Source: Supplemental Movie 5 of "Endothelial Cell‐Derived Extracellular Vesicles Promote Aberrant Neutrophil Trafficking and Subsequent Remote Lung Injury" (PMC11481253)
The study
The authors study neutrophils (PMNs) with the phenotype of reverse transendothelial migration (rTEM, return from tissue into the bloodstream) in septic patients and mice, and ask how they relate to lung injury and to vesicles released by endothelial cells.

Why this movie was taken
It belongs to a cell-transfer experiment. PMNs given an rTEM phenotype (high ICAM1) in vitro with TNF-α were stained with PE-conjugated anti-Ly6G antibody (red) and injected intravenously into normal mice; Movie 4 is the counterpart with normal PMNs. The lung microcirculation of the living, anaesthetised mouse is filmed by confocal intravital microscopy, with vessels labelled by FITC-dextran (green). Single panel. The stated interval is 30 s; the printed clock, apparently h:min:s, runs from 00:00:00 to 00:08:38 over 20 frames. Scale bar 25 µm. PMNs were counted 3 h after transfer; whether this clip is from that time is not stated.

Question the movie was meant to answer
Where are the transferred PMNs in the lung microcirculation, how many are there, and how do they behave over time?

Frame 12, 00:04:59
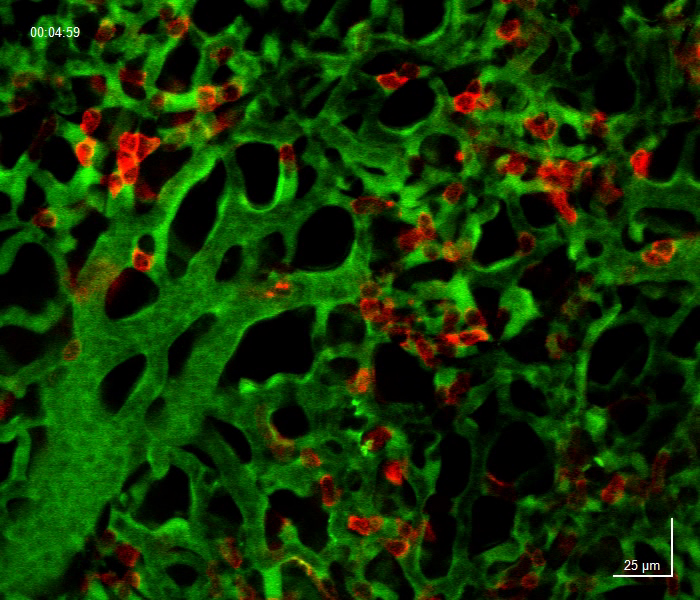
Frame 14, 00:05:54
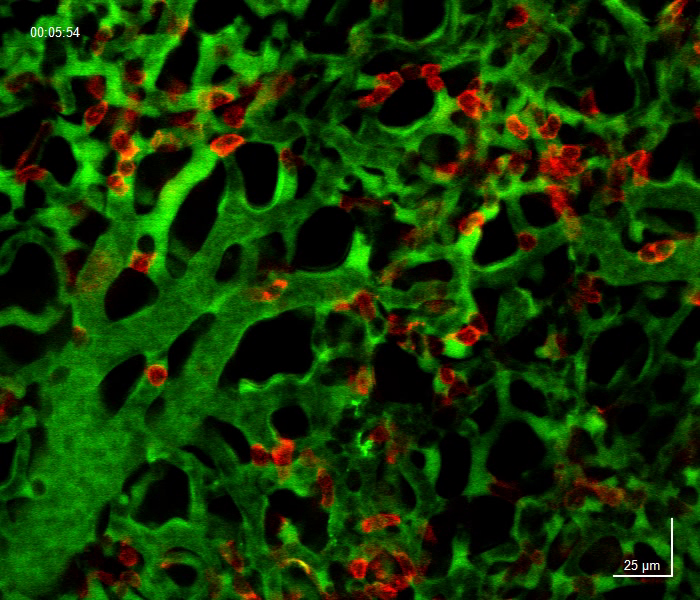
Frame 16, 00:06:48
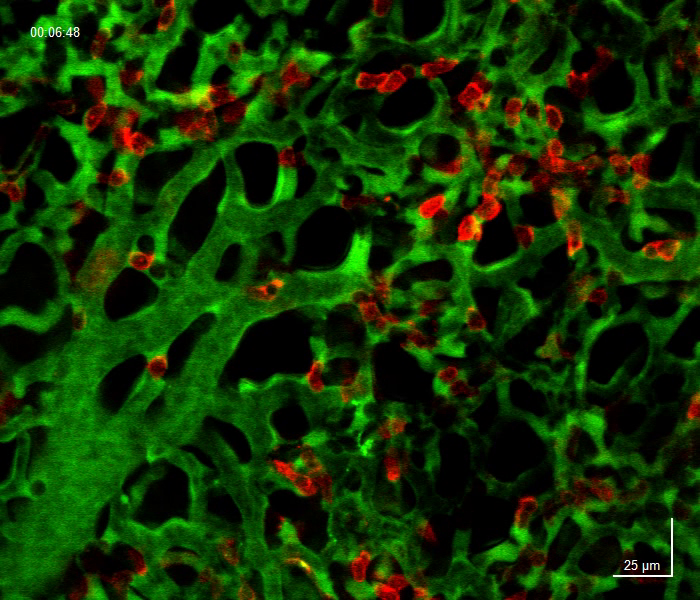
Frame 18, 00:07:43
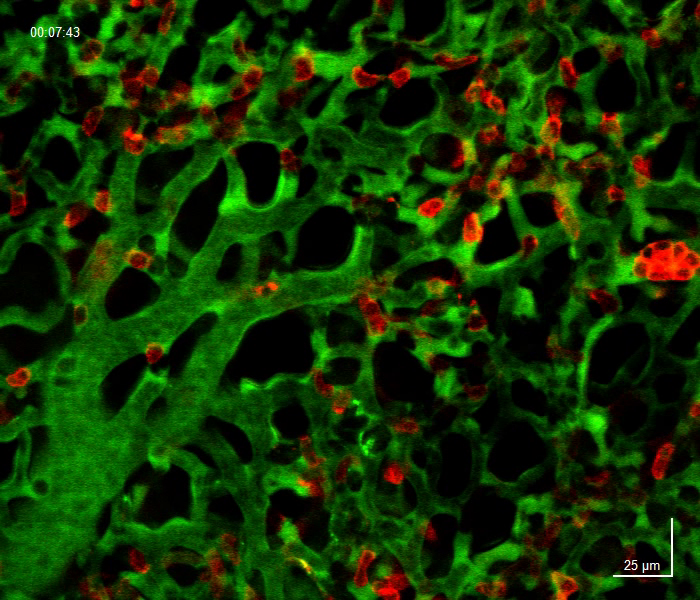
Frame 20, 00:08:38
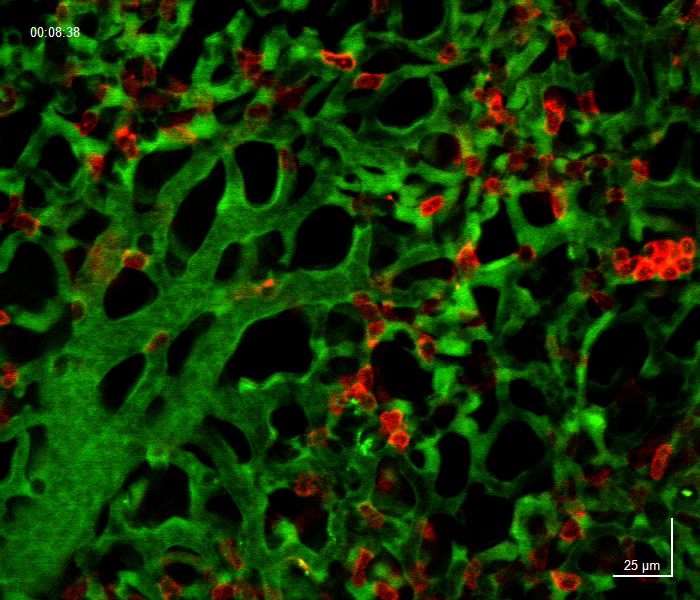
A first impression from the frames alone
A multicellular PMN aggregate appears within one frame interval where a resident PMN pair had sat all along, then loosens in place. Frames: a small bright PMN group occupies this vessel from frame 1 to frame 17. By frame 18 about ten or more tightly packed, bright-rimmed cells fill most of the lumen, with bright dextran beside them. By frame 20 they are spread along the vessel and the dextran is dimmer. A separate bright PMN appears in a small vessel in the same interval and stays. Knowledge: ICAM1 on one PMN can in principle bind β2-integrin on another, and TNF-α promotes PMN aggregation. Inference: ICAM1-high PMNs may form homotypic microemboli that catch on resident PMNs. The simultaneous arrivals hint at a shower of preformed clumps rather than local recruitment. Agglutination by the bivalent anti-Ly6G antibody, or clumping during preparation, is a serious alternative.

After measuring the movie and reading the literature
White blood cell clump suddenly plugs lung vessel
Once, in one film of a living mouse lung, a plug of about eight to ten labelled white blood cells appeared in a small vessel within 27 seconds, where an earlier smaller cluster had been falling apart, and then began to lose cells; how and why the plug formed cannot be told from the film.

The tests that would decide the cause could not be run: there is no faster film, no view of the injected suspension, no Fab, dye or blocking control, no platelet label, and no normal-cell movie at matched number. What follows rests on one event in one movie.

The event is real. Between frames 17 and 18, about 27 s apart, labelled area in a vessel about 17 um wide rises from 100 to 393 um2, and about eight to ten cell rims can be seen. It is the largest new patch in 19 intervals, 247 um2 against 174. Frame shift is about 1 px and vessel walls stay in place, although the green correlation is slightly low here, so a small field-wide change is not excluded. The left edge then advances about 4 um per frame and cells separate there, while most of the clump stays packed.

Two parts of the first account were wrong. The site did not hold a pair throughout: it held five to seven cells in frames 1-4, three or four later, and two from frame 12. And there was no shower: the second arrival is one cell, and new area elsewhere is in the usual range. Smaller groups of about three to six cells appear at three other time points and break up.

Bright dextran lies on the side where cells are shed, as expected downstream of a leaky plug, so I infer arrival from off-field on the right. Arrival in one body is not shown; by a rough estimate with assumed flow, enough single cells could pass in 27 s to jam on the residents.

The cause is untested. The transferred cells carry more ICAM1 and CD11b, but they were also stained with bivalent antibody. None of five other movies shows a plug of this size. That is weak evidence: Movie 4 has six times less labelled area, Movie 2 has new patches up to 212 um2, and Movie 7, without transferred cells, has a group of three or four cells that appears and separates. The last point speaks against a cause special to ICAM1-high cells.

The paper does not discuss clumps in the passages found. Fig 3G appears to be frame 20, cropped at the clump's leading edge. The nearest opened paper, PMC8089477, reports PMN clusters growing in lung microvessels after bacterial challenge. I rate this a new case of a known kind, with preparation artefact unresolved.

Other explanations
1. Rapid jam of single cells on the resident pair: 38%. For: residents present, flux may suffice. Against: few passing PMNs seen in that vessel in frames 12-17; untestable at 27 s.
2. Clumping by bivalent anti-Ly6G or in preparation: about 25%, a cause of arrival as a clump. For: cells were stained with PE anti-Ly6G before injection; no straining step seen in the transfer passage read. Against: no clumps in Movie 4, but too few cells to test; imaging stated as 3 h after transfer.
3. ICAM1/beta2 homotypic clumps: about 15%. For: ICAM1 and CD11b raised on the transferred cells (Fig 3B,C). Against: no blockade; grouping also in Movie 7 with no transferred cells.
4. Platelet-, fibrin- or NET-bound clumps: about 15%, no label.
5. Host PMNs (a matter of identity, not exclusive of 1-4): IVM Methods give 25 ug PE anti-Ly6G intravenously before imaging. Against: few red cells in Movie 4.
6. Focus shift or motion: 7%. For: correlation slightly low at 17-19. Against: shift about 1 px, walls in place.

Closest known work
Nearest opened: PMC8089477 (passages). Same: anti-Ly6G-PE lung intravital imaging; PMN clusters in microvessels that enlarge as circulating PMNs stop. Differs: heat-killed E. coli, endogenous cells, no single-interval plug in the passages read. Left as new: one abrupt plug of about 8-10 cells in a mouse given TNF-alpha-primed PMNs, at a site where an earlier cluster dwindled.
PMC12453104 (opened, passages): sickle mice with hemin; mentions pulmonary arteriole microemboli and cites PMC5214368, which I could not open; by title, arteriolar neutrophil-platelet microemboli.
PMC10906226 (abstract opening only): neutrophil-platelet aggregates block lung microvessels after smoke and flu, formed in situ.
PMC4965216 (abstract opening only): CD13 and homotypic neutrophil aggregation.
My searches found none on transferred ICAM1-high or rTEM PMNs arriving as clumps; this is limited to the open collection.

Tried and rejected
'Resident pair all along': rejected, 5-7 cells at first. 'Shower of clumps': not supported, second arrival is one cell and other new area is in the usual range. Uniqueness by patch or blob size across movies: not supported, Movies 2 and 7 come close or exceed it through crowding. Top Movie 1 patches: artefact of a misplaced first frame whose clock equals the last. Movie 4 as proof that normal PMNs do not clump: rejected, too few cells. Direct tracking of arrival or flow: not possible at 27 s. Brightness as a sign of different cells: rejected, saturation and overlap.

